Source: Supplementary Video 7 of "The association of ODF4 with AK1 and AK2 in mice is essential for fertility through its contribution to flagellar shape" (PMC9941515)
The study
The authors delete the Odf4 gene in mice and compare the shape and movement of the sperm flagellum with those of wild-type (Odf4+/+) sperm. ODF4 is a protein of the outer dense fibers, cytoskeletal elements that run along the flagellum around the microtubular axoneme.

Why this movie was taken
It is the wild-type control in a demembranation assay, at the detergent step. Sperm first swim in TYH medium for 90 min, then are diluted 1:10 into a solution with 0.1% Triton X-100, which disrupts plasma and mitochondrial membranes but leaves the axoneme and its cytoskeletal supports in place. Other movies cover sperm before detergent and after later transfer to an ATP-containing solution. The label reads Odf4+/+, Movie 7. Single panel, grayscale light microscopy on a DMi8 microscope (x20 or x40 objective); no fluorescent marker. No clock or scale bar is visible; the frame interval of this file is not stated. A sperm head is about 7 µm long.

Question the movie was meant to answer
What do the shape and movement of wild-type sperm flagella look like after detergent treatment, before ATP is supplied?

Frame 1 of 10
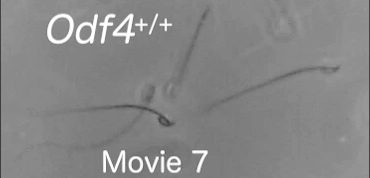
These are wild-type mouse sperm, each with a hook-shaped head that carries the nucleus and a long flagellum. At the flagellum's core, a 9+2 axoneme uses dynein motors to slide neighbouring microtubule doublets past each other, and their attachments turn that sliding into bends. Outer dense fibers, which contain ODF4, run alongside the doublets and add stiffness and tensile strength. Mitochondria wrap them in the midpiece, and a fibrous sheath surrounds them in the principal piece.

Triton opens the plasma and mitochondrial membranes, so soluble ATP should escape into the diluted medium. Dynein then loses its fuel, and the shape that remains should mostly reflect the passive mechanics of the cytoskeleton. This makes the step a baseline for asking later whether added ATP restarts beating.

In this frame the flagella are extended, and they are still joined to their heads where the join can be seen. The two sharpest sperm each bend gently just behind the head, probably along the midpiece, then run nearly straight; a fainter one follows a shallow S, and a fourth shaft is nearly straight. None of the traceable flagella folds into a hairpin, so the skeleton is extended in detergent, though without these cells before treatment I cannot say it kept its original form. Their far ends fade, probably by leaving the focal plane, so tip shape is uncertain. A single frame cannot show whether they still beat, nor does contrast alone prove the membranes are gone.

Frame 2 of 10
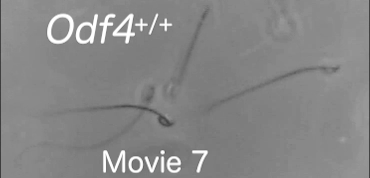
The sperm hold still: each clearly visible flagellum keeps the same bend behind the head and the same path along its length, and no head has turned or advanced. Heads stuck to the glass could explain the lack of swimming, but a live tail on a stuck head would still sweep from side to side, and these do not. Stillness in several cells at once fits axonemes that have lost their ATP through opened membranes, although two frames with an unknown interval cannot exclude very slow or intermittent beating.

The retained curves could be the passive rest shape of the axoneme and outer dense fibers. Alternatively, they could be partly locked by dynein: in sea urchin sperm, abrupt ATP removal leaves dynein bound tightly to microtubules and freezes bends in rigor. This movie cannot yet separate the two. The faint changes at the far tail tips are too close to the background to count as movement.

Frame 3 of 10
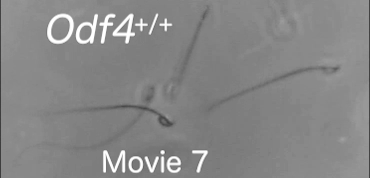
The sperm remain motionless, with every traceable flagellum keeping the bend and course it had before. The flagellum that looks straight beyond its bend lies along the same line from midpiece to fading tip, with no travelling wave and no relaxation of the curve. A third matching frame makes chance sampling of a beat at the same phase less likely, because several cells would have to beat in step with the frame interval. Loss of ATP, leaving dynein unable to cycle, is still the simplest reading.

The bends also do not visibly straighten over this interval, so they are stable on this timescale, whether through passive stiffness, dynein cross-bridges in rigor or adhesion to the glass. The tails do not visibly drift either. The cells may rest on or stick to the surface, but this does not show it, because a sperm this long diffuses slowly and the interval is unknown. Stillness alone does not show that the motors are intact; that needs the later ATP step.

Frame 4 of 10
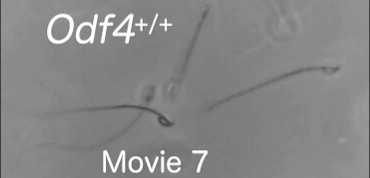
The wild-type sperm are still inactive: heads, midpiece bends and the rest of each traceable flagellum keep their positions, and no bend starts or travels. This continues to fit dynein without usable ATP, and the close-up area shows nothing larger than background flicker.

The blurred sperm, whose S-curved tail crosses that of a sharp neighbour, is useful here. Its head lies outside the focal plane, so it probably sits at a different depth, yet it is just as still and keeps its curve. Contact of the whole cell with one surface is therefore a less likely common cause of the stillness, although part of it may be attached. Lack of fuel shared by all the cells explains the match between depths more simply.

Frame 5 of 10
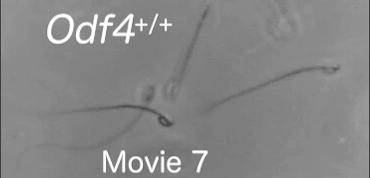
The sperm did not visibly change: the principal piece of the sharp, separate sperm follows the same line, its midpiece bend is unaltered, and the other traceable tails also hold their course.

The still principal piece bears on the fuel supply. In mouse sperm, much of the ATP for this region comes from glycolysis, and other work shows that several glycolytic enzymes are anchored to the fibrous sheath and resist Triton. Some glucose from the TYH medium probably remains after the 1:10 dilution, so these enzymes could in principle still feed nearby dynein. No bend forms or travels here, so any such local supply is not sustaining visible beating. Probably the soluble adenine nucleotides and NAD that glycolysis needs have washed out through the opened membrane. The frames do not measure ATP, however, and detergent damage to the motors or their regulation would look the same.

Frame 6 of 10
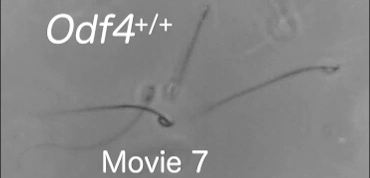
The sperm again did not visibly change. The separate sharp sperm keeps the same midpiece bend and straight principal piece, and the others hold their positions, so there is still no sign of dynein-driven bending.

The flagella also remain single, unsplit shafts, with no filaments splaying or looping out from the sides. In other work, demembranated rodent sperm given ATP can come apart by sliding, pushing doublets and their attached outer dense fibers out of the flagellum when the structures holding them together weaken. The absence of visible extrusion here fits a skeleton that is still bundled and motors that lack fuel, but it does not test how strong those connections are, because little active sliding force is probably being produced. Light microscopy would also miss small internal breaks, so intact outline is not proof of an intact 9+2 axoneme.

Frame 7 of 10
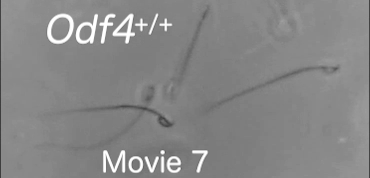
The sperm remain without a beat: heads, midpiece bends and the visible principal pieces keep their positions, which still fits dynein without usable ATP.

The clearest differences are at the far ends, where the last curve of the S-shaped tail and, slightly, the end of the sharp tail it crosses have become harder to see. Neither end reappears along a new path, so this is not evidence of bending; lost contrast in the video is the likeliest cause, although a slight tilt out of focus is possible. These ends lie only about 50 to 60 µm behind the heads, whereas a mouse sperm is around 120 µm long (PMC8159377), so they are probably within the principal piece rather than at the thin tip. There the dense fibers have begun to taper but still reinforce the doublets, and closer to the head they are thicker and probably make the shaft too stiff for thermal motion to bend it visibly. An unpowered flagellum could therefore look rigid even without dynein locked in rigor.

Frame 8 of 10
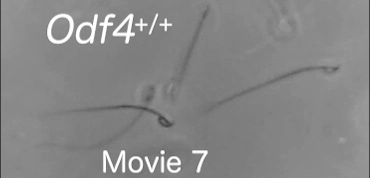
The sperm did not visibly change: no bend starts or travels, and the heads and traceable tails keep their positions, again consistent with dynein without usable ATP.

The held shape also says something about the junction between midpiece and principal piece, where a septin ring, the annulus, marks the boundary. In other mouse mutants in which this ring is missing or misplaced, the flagellum often bends sharply there, even into a hairpin (PMC11648301). A mouse midpiece is roughly 20 µm long, so the junction should lie about three head lengths behind the head. The well-separated sharp sperm passes through that region as a smooth shaft, its gentle curve lying mostly within the midpiece. The dense fibers and axoneme that cross the junction therefore probably keep it aligned without membrane tension or beating, although the annulus itself cannot be resolved.

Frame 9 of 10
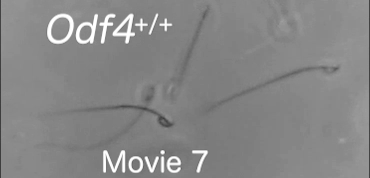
The sperm again did not visibly change: heads, bends and traceable shafts keep their positions. The nearly straight shaft between the two sharp sperm is crisp at one end and broadens into blur at the other, so it probably slopes through the focal plane. Its crisp end has a dark, hook-tipped segment about one head long, set off by a slight notch, so this is probably a head seen edge-on; the blurred round body beside the other end may belong to another cell. Its stillness and straightness on a slope suggest that lying flat on the glass is not what holds every flagellum extended.

The head also gives a ruler. The two sharp flagella can be followed for only seven or eight head lengths, roughly 50 µm, whereas a mouse sperm is around 120 µm long (PMC8159377). The movie therefore shows mainly the midpiece and proximal principal piece, where dense fibers are thickest, and says little about the distal half. Strong distal beating would probably rock the visible part, so it is unlikely, but weak tip movement could be missed.

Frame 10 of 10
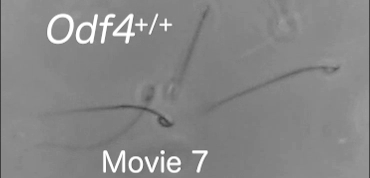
The sperm did not visibly change: the last frame again shows extended, unsplit flagella with the same bends and no beat. For wild-type sperm in detergent, the visible state is therefore a gently curved midpiece and open proximal tail, without active bending, most simply because dynein lacks ATP. Across all ten frames the clearest shafts keep their course to within about 0.3 µm, far less than the micrometres-wide sweep of a beat.

As a control, this suggests that a normal skeleton containing ODF4 does not need beating to stay extended. It does not show which component keeps it so; comparison with Odf4-deficient sperm would test what ODF4 adds. Some sperm in any preparation are already immotile, so with only a few cells here, the earlier movie is needed to attribute the stillness to detergent, and restarting with added ATP would show that the motors survived.

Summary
A mouse sperm flagellum beats when ATP-driven dyneins slide axonemal doublets against each other and structural links convert that sliding into bends. Outer dense fibers, which contain ODF4, stiffen the shaft. Triton opens the membranes, so soluble ATP should wash out and leave the cytoskeleton without fuel.

From frame 1 to frame 10 (interval unknown, so no times in seconds), the wild-type sperm did not visibly move; the clearest shafts kept their course to within about 0.3 µm. Heads stayed in place, joined to their tails where the join can be seen. The two sharp sperm kept a gentle bend behind the head and a nearly straight course beyond it; a blurred one kept an S, and another stayed nearly straight. No bend started, travelled or relaxed. The S-shaped tail's end faded from frame 7, most likely from lost contrast. Loss of ATP is the simplest explanation, probably with the stiff fibers and axoneme holding the tails extended; rigor dynein, partial adhesion, detergent damage and prior immotility remain possible.

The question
After detergent and before ATP, the visible wild-type flagella are extended, gently curved and motionless, without a hairpin or splayed filaments. Frame 1 shows the shapes; frames 1 to 10 together show the lack of beating, with frames 1, 3, 6, 8 and 10 matching closely. The movie answers the question partly. It is clear for the midpiece and proximal principal piece of these few cells, but the distal tails fade and the frame interval is unknown, so weak tip movement or slow, intermittent beating could be missed. By itself it cannot show that detergent caused the stillness, that ATP is absent or that the motors survive. The companion movies help: wild-type sperm beat before detergent, one of them with its head staying in place, and bend again after ATP is supplied. This supports reversible loss of fuel over permanent damage, although those are other cells. In the matching detergent movie, Odf4-/- sperm are also without a beat, yet they keep a sharp bend part-way along the tail, probably at the end of the midpiece. That shape therefore does not need beating or, if extraction was complete, intact membranes.

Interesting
1. The cells hold different curves: gentle bends in the two sharp sperm, an S in the blurred one and a nearly straight tail in another. Rigor dynein may have frozen different beat phases, although viewing angle or adhesion could contribute. Confidence is low. Test by imaging the same cells in 3D before and during detergent, then adding ATP with vanadate, which should release rigor but block beating.

2. No thermal bending is visible, even in the out-of-focus S-shaped tail. The shaft could be very stiff, through dense fibers, rigor dynein or both. Stillness is certain at this resolution for the clear shafts, less so for faint ends; the cause is not. Test by measuring bending stiffness with optical tweezers or microneedles in both genotypes, with and without ATP plus vanadate.

3. Where the head-tail junction can be seen, it stays joined without a sharp kink, so this coupling probably does not need an intact membrane. Confidence is moderate for these cells, but no force was applied. Test by pulling heads or applying calibrated flow after detergent, then examining the connecting piece by electron microscopy.

